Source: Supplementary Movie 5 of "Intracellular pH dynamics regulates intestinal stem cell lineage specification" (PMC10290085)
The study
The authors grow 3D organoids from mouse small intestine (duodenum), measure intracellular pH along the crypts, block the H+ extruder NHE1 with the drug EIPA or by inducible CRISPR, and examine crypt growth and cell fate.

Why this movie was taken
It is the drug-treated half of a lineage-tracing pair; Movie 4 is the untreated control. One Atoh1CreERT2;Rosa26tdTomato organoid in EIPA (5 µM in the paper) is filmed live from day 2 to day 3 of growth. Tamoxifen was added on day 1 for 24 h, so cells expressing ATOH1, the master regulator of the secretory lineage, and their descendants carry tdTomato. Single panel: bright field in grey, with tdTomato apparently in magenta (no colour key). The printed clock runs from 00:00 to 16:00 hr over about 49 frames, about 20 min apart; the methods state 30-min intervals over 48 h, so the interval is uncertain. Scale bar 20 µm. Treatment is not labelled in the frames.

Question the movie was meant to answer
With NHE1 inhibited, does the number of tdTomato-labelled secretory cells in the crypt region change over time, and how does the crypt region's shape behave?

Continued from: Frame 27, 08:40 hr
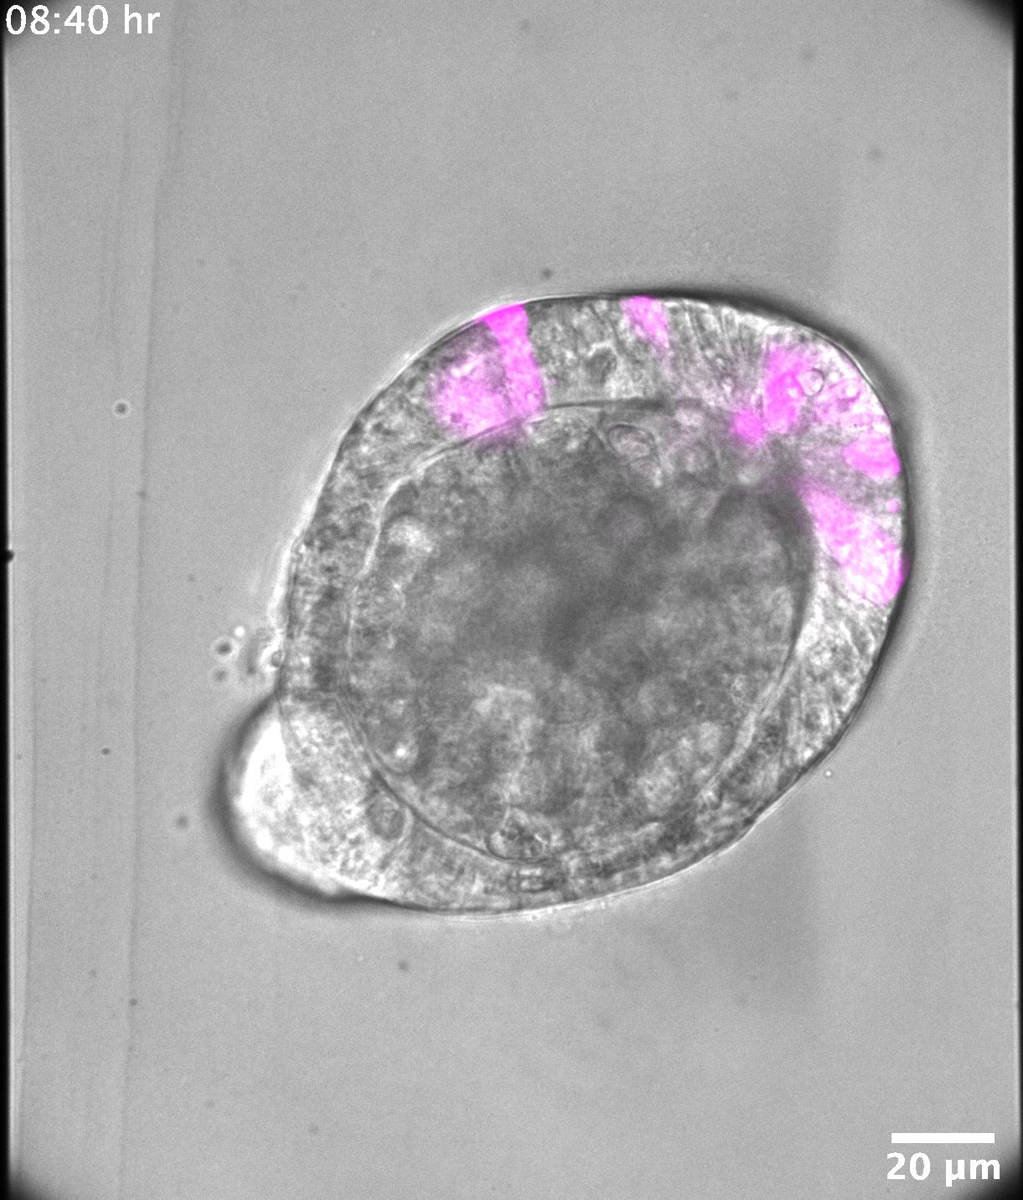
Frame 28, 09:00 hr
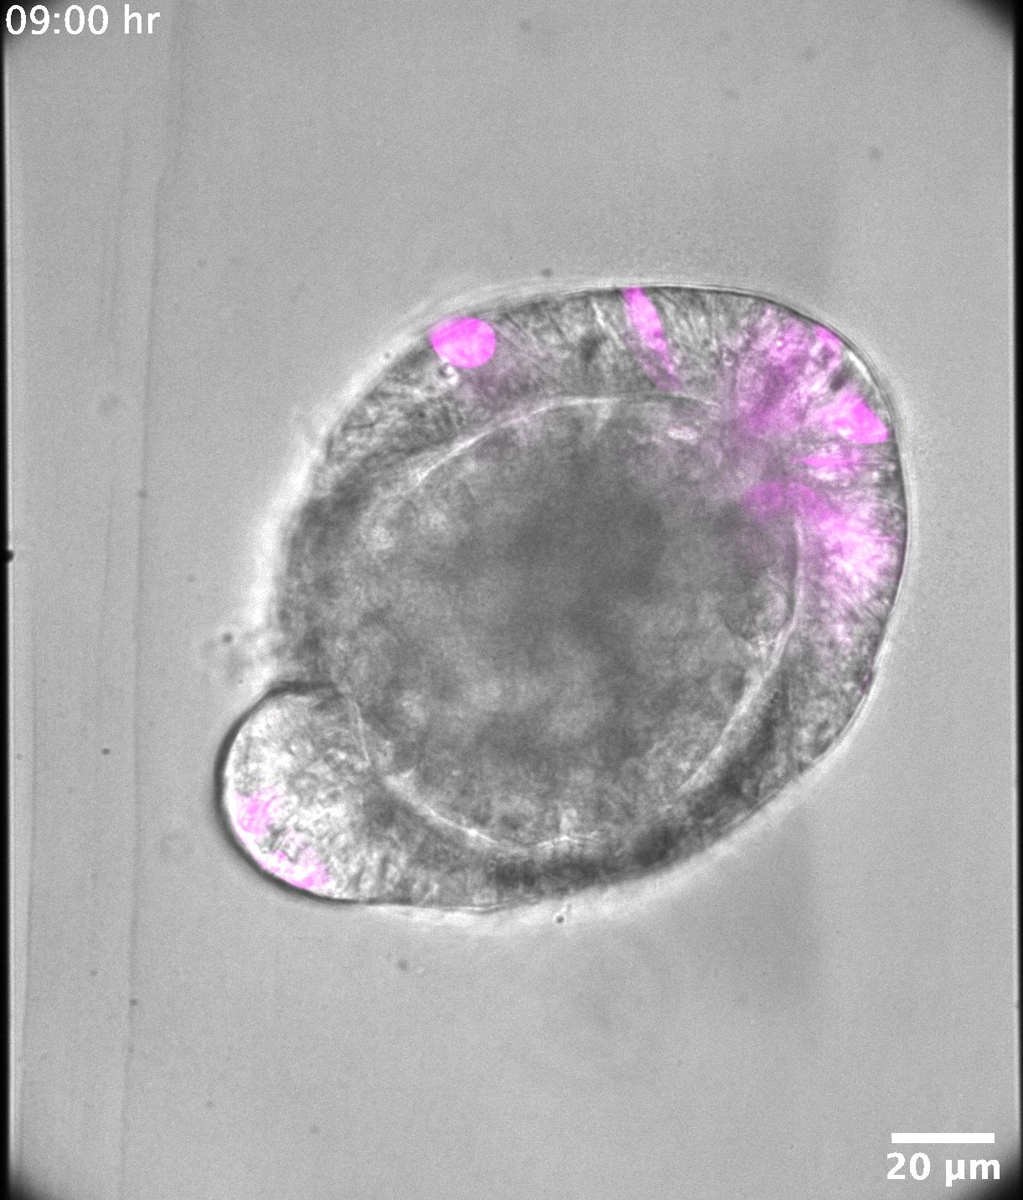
The bud's tdTomato signal returns within 20 minutes, supporting the view that its loss from sight was a sectioning effect rather than loss of the secretory cell. Two faint patches now lie along the basal side of the tip, about 13 µm apart. They could be separate cells or parts of the one curved cell inferred earlier, so a gain remains unproven. The bud's outline and neck cleft sharpen while the tip barely moves, so this is not clear growth; the main body's opposite blurring near the neck confirms a changed focal level.

On the flank, the column and its broad neighbour give way to one rounded basal body about 12 µm across, with faint label beneath it. A basal cell body, like the one seen earlier, fits better than apical mitotic rounding. The slender labelled cell now spans most of the wall.

The opposite cluster looks broader but hazier, probably from overlapping cells. Its compact apical body is no longer distinct and left no visible daughters, so it gives no evidence of division. There is still no bud.

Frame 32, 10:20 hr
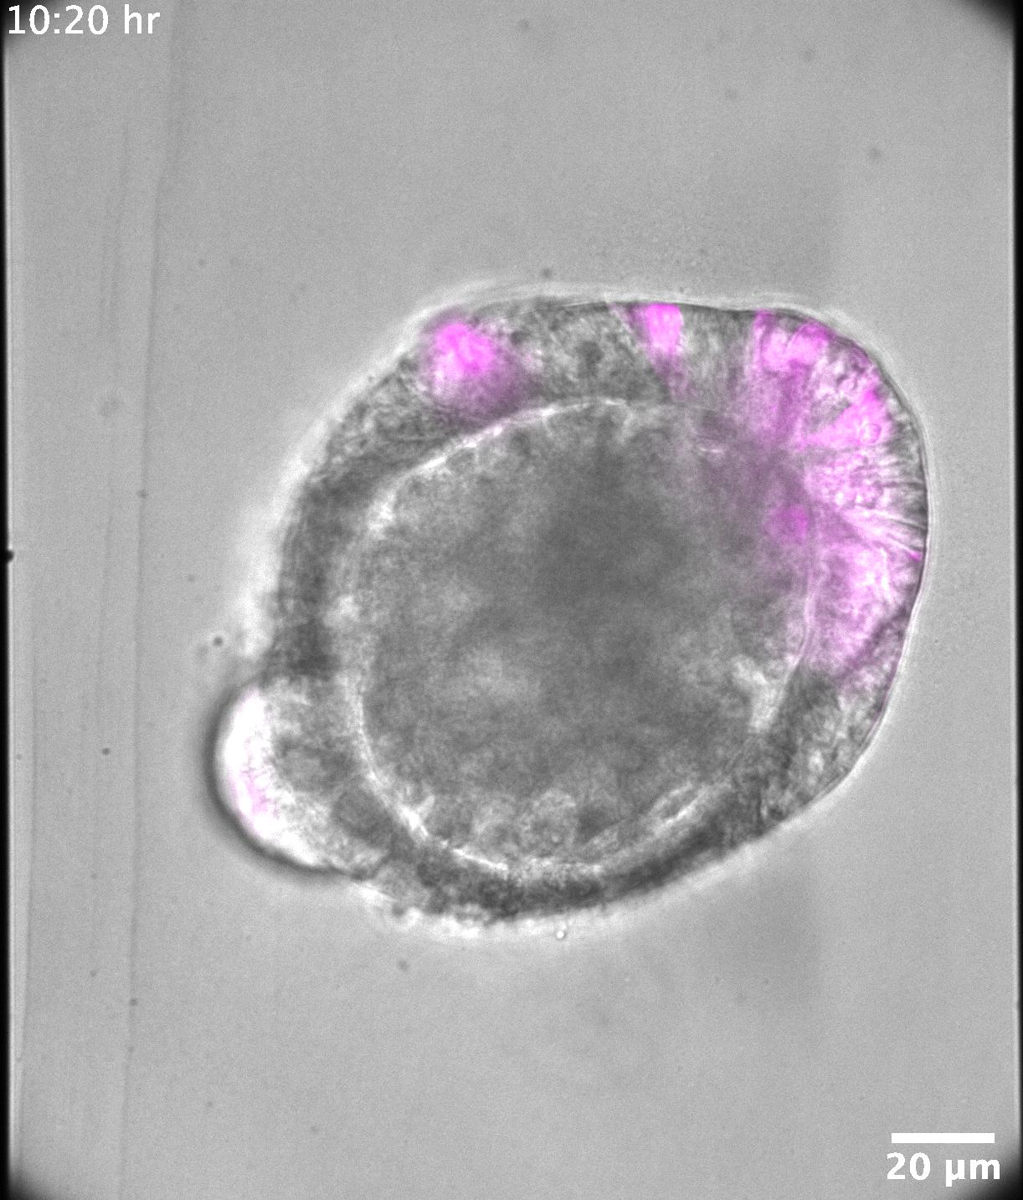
The organoid shows possible proliferation without a gain of labelled secretory cells in the bud. At 10:00 an unlabelled cell about 10 µm across sits rounded against the lumen beside the bud's base, with a thin line running basally. This apical rounding fits mitosis better than the basal rounding seen on the flank. By 10:20 it is gone from view without visible chromosomes or daughters, so apical extrusion or a focal change remains possible.

The bud does not grow. Its tip barely moves, while its dome narrows and a second notch forms on the flatter side of the neck. Neck bending could do this, but blur suggests a cut nearer the bud's edge. The two tdTomato patches fade to one faint basal crescent, so two cells remain unproven.

The opposite cluster fans into clearer, granular wedges over a broader stretch, probably through focus. Its wall sits about 3–4 µm farther out, but this shift fluctuates and is not yet a bud.

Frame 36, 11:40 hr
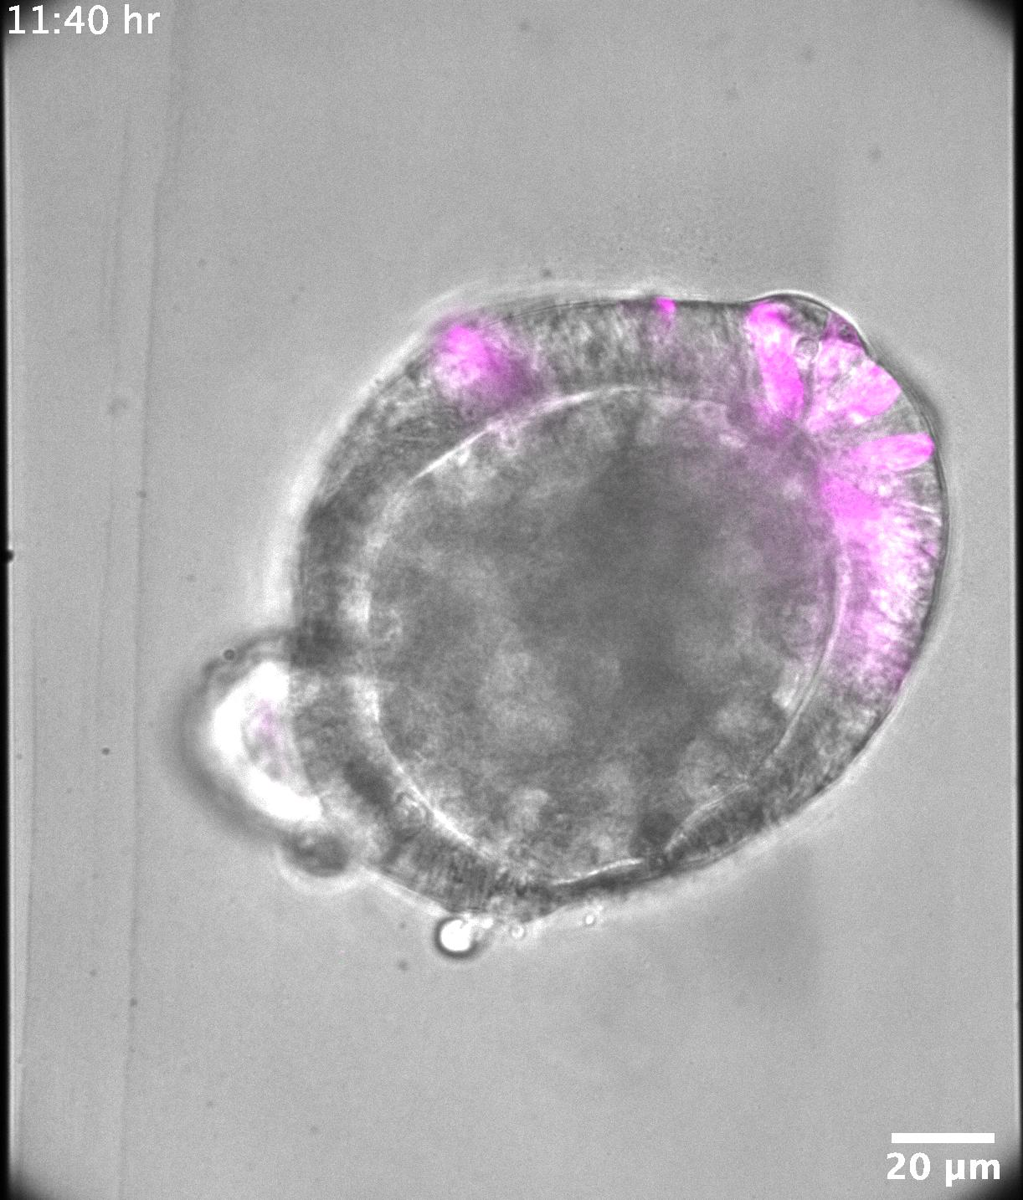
The opposite secretory cluster begins to change the epithelium's basal contour, its first outward bulging. A shallow dome about 20 µm wide rises over one side from 11:00 and persists to 11:40, set off by a small notch, while a labelled wedge nearby pushes out its own basal end. Cells narrowing apically and broadening basally could start a crypt this way, but local swelling or a new section could too, so this is not yet an established bud. The tdTomato cells resolve into at least four wedges around a rounded, probably vacuolar inclusion, without a clear gain.

The original bud tilts or sinks from focus, its edge becoming a bright crescent around one faint tdTomato patch; its apparent outward shift cannot be read as growth. Two unlabelled globes appear basally: a refractile one, about 8 µm across, beside the main wall, and a larger one at the bud's base. Basal extrusion or blebbing is possible, as is debris. The slender flank cell reduces to a basal spot, probably by leaving the plane.

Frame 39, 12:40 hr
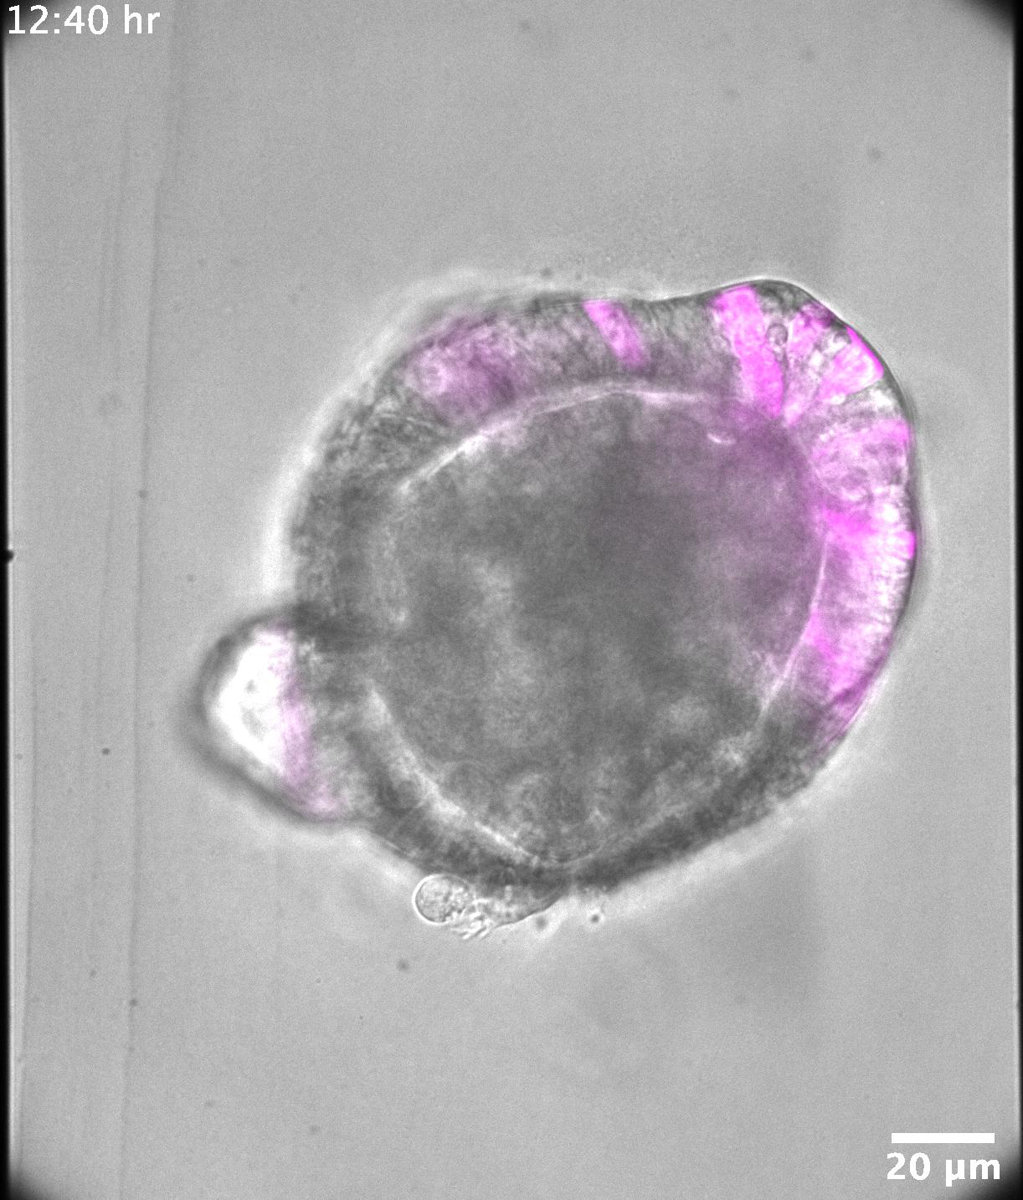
The opposite secretory cluster keeps building its outward bulge, which strengthens the case for an early crypt bend. The shallow dome merges with its neighbouring bump into one smooth shoulder about 40 µm wide, and a concavity forms on its flank side. Meanwhile, the organoid's cross-section narrows by about 5 µm, so deflation could exaggerate the bend without growth.

The labelled zone also extends more clearly to the cluster's far edge, where a tdTomato patch with a basal foot emerges from dim, diffuse signal at 12:00 and persists. Labelled area across the organoid rises by about a third in this hour, blur included. A cell entering the plane or building up reporter is likelier than a birth in this time, and the overlapping wedges cannot be counted.

In the original bud, tdTomato becomes a faint band across the base, but bright-field glare hides label elsewhere, so neither cell number nor spread can be judged. The bud does not lengthen. The globe at its base blends into the bud's contour by 12:00, making extrusion there less likely.

The unlabelled basal globe enlarges, recompacts, then reaches about 12 µm with ragged fragments, consistent with a dying, blebbing cell, though focus also varies. The slender flank cell progressively reappears, confirming that it was not lost.

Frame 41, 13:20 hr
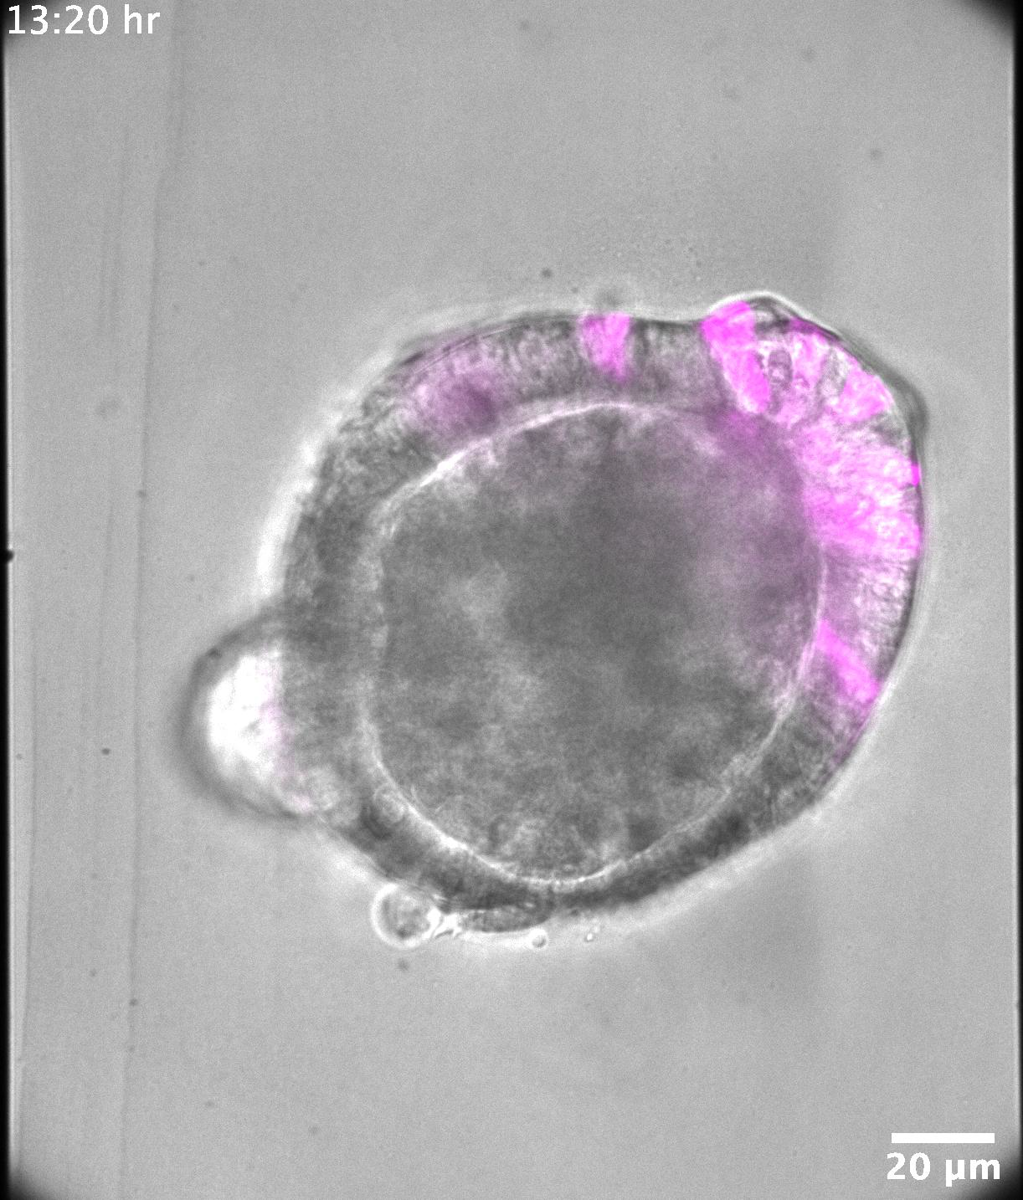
The opposite secretory cluster's outward bulge does not progress to a crypt. Its smooth shoulder breaks into a narrower dome about 20 µm wide and a separate corner farther round, so the merger noted at 12:40 no longer supports a steadily growing bud. Local swelling or a different section fits better, though the flank-side concavity persists. The wedges there fuse into a broader tdTomato mass, probably overlapping cells. At its far edge, broad signal resolves into one wall-spanning cell; neither change is a countable gain.

The slender flank cell broadens basally to about 10 µm without dividing. The main lumen keeps its size, while its apical border sharpens across the bud's neck; the bud's blur and fading tdTomato suggest a focal change rather than closure or cell loss.

Near the neck, an unlabelled oval body gives way to a smaller ring closer to the lumen, possibly a vacuole or rounding cell. The basal globe shifts several micrometres toward the bud, trailing a strand, consistent with a loosened dying cell.

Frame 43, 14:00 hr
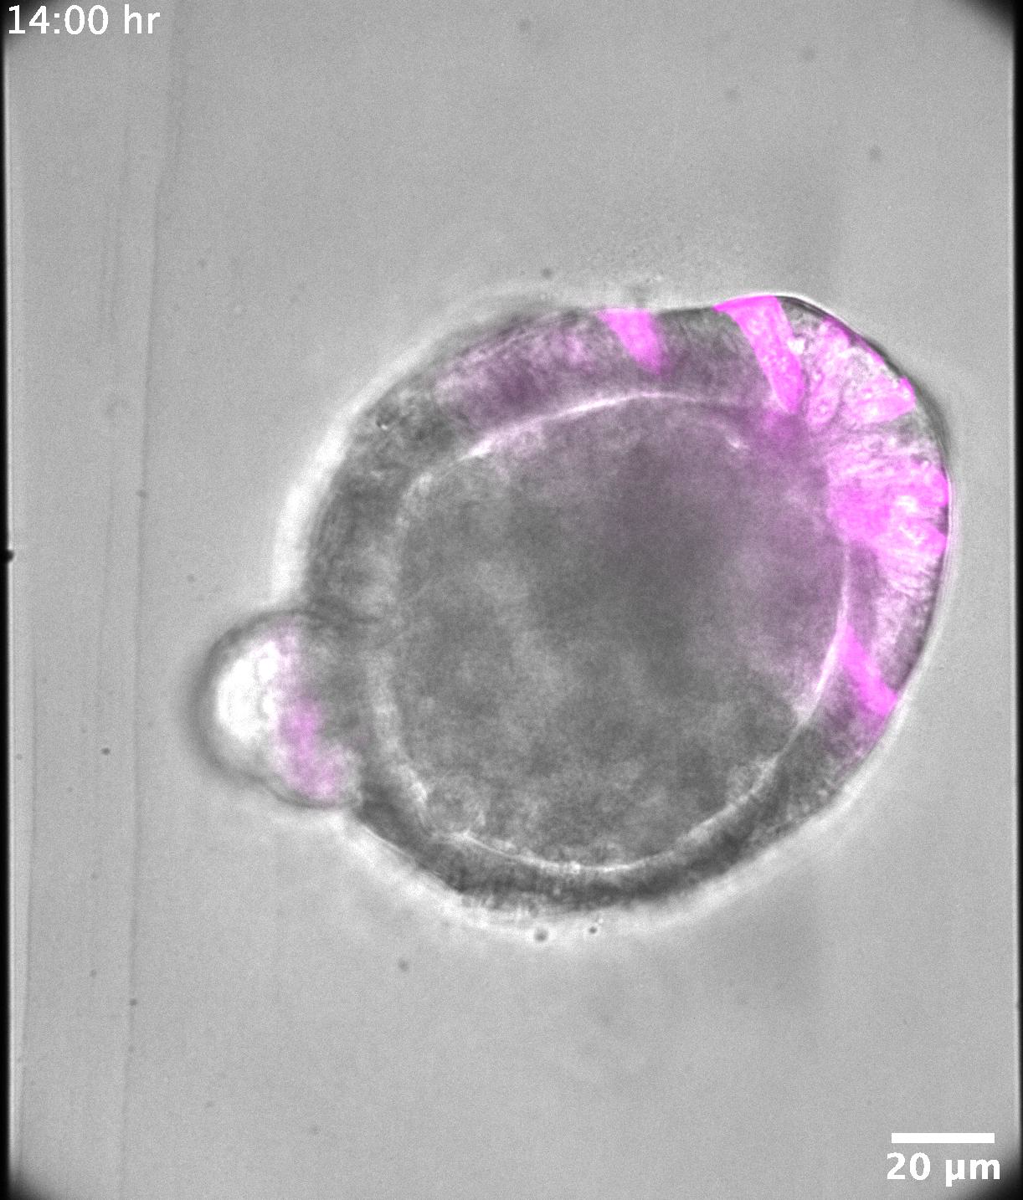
The secretory cluster keeps its crypt-like organisation without forming a bud or clearly gaining cells. Its fused tdTomato mass separates into granular wedges around the apical convergence. At the cluster's flank side, one labelled cell lengthens into a wall-spanning wedge with a broad basal foot. The narrow dome and corner blend back into a smooth, shallow shoulder, so their separation at 13:20 was probably sectioning or a transient shape rather than a lasting setback. The large vacuolar inclusion is no longer in view.

In the original bud, tdTomato spreads from a trace into a faint, patchy band across the base, confirming that label was hidden rather than lost. It could represent several overlapping cells or one blurred cell, so no gain is established. The neck becomes sharper as the main body shifts about 5 µm away while the bud tip follows only partly, which suggests tilting or slight stretching rather than outward growth.

The basal globe detaches by 13:40, several micrometres from the wall, and is gone by 14:00, supporting a loosened dying cell or debris.

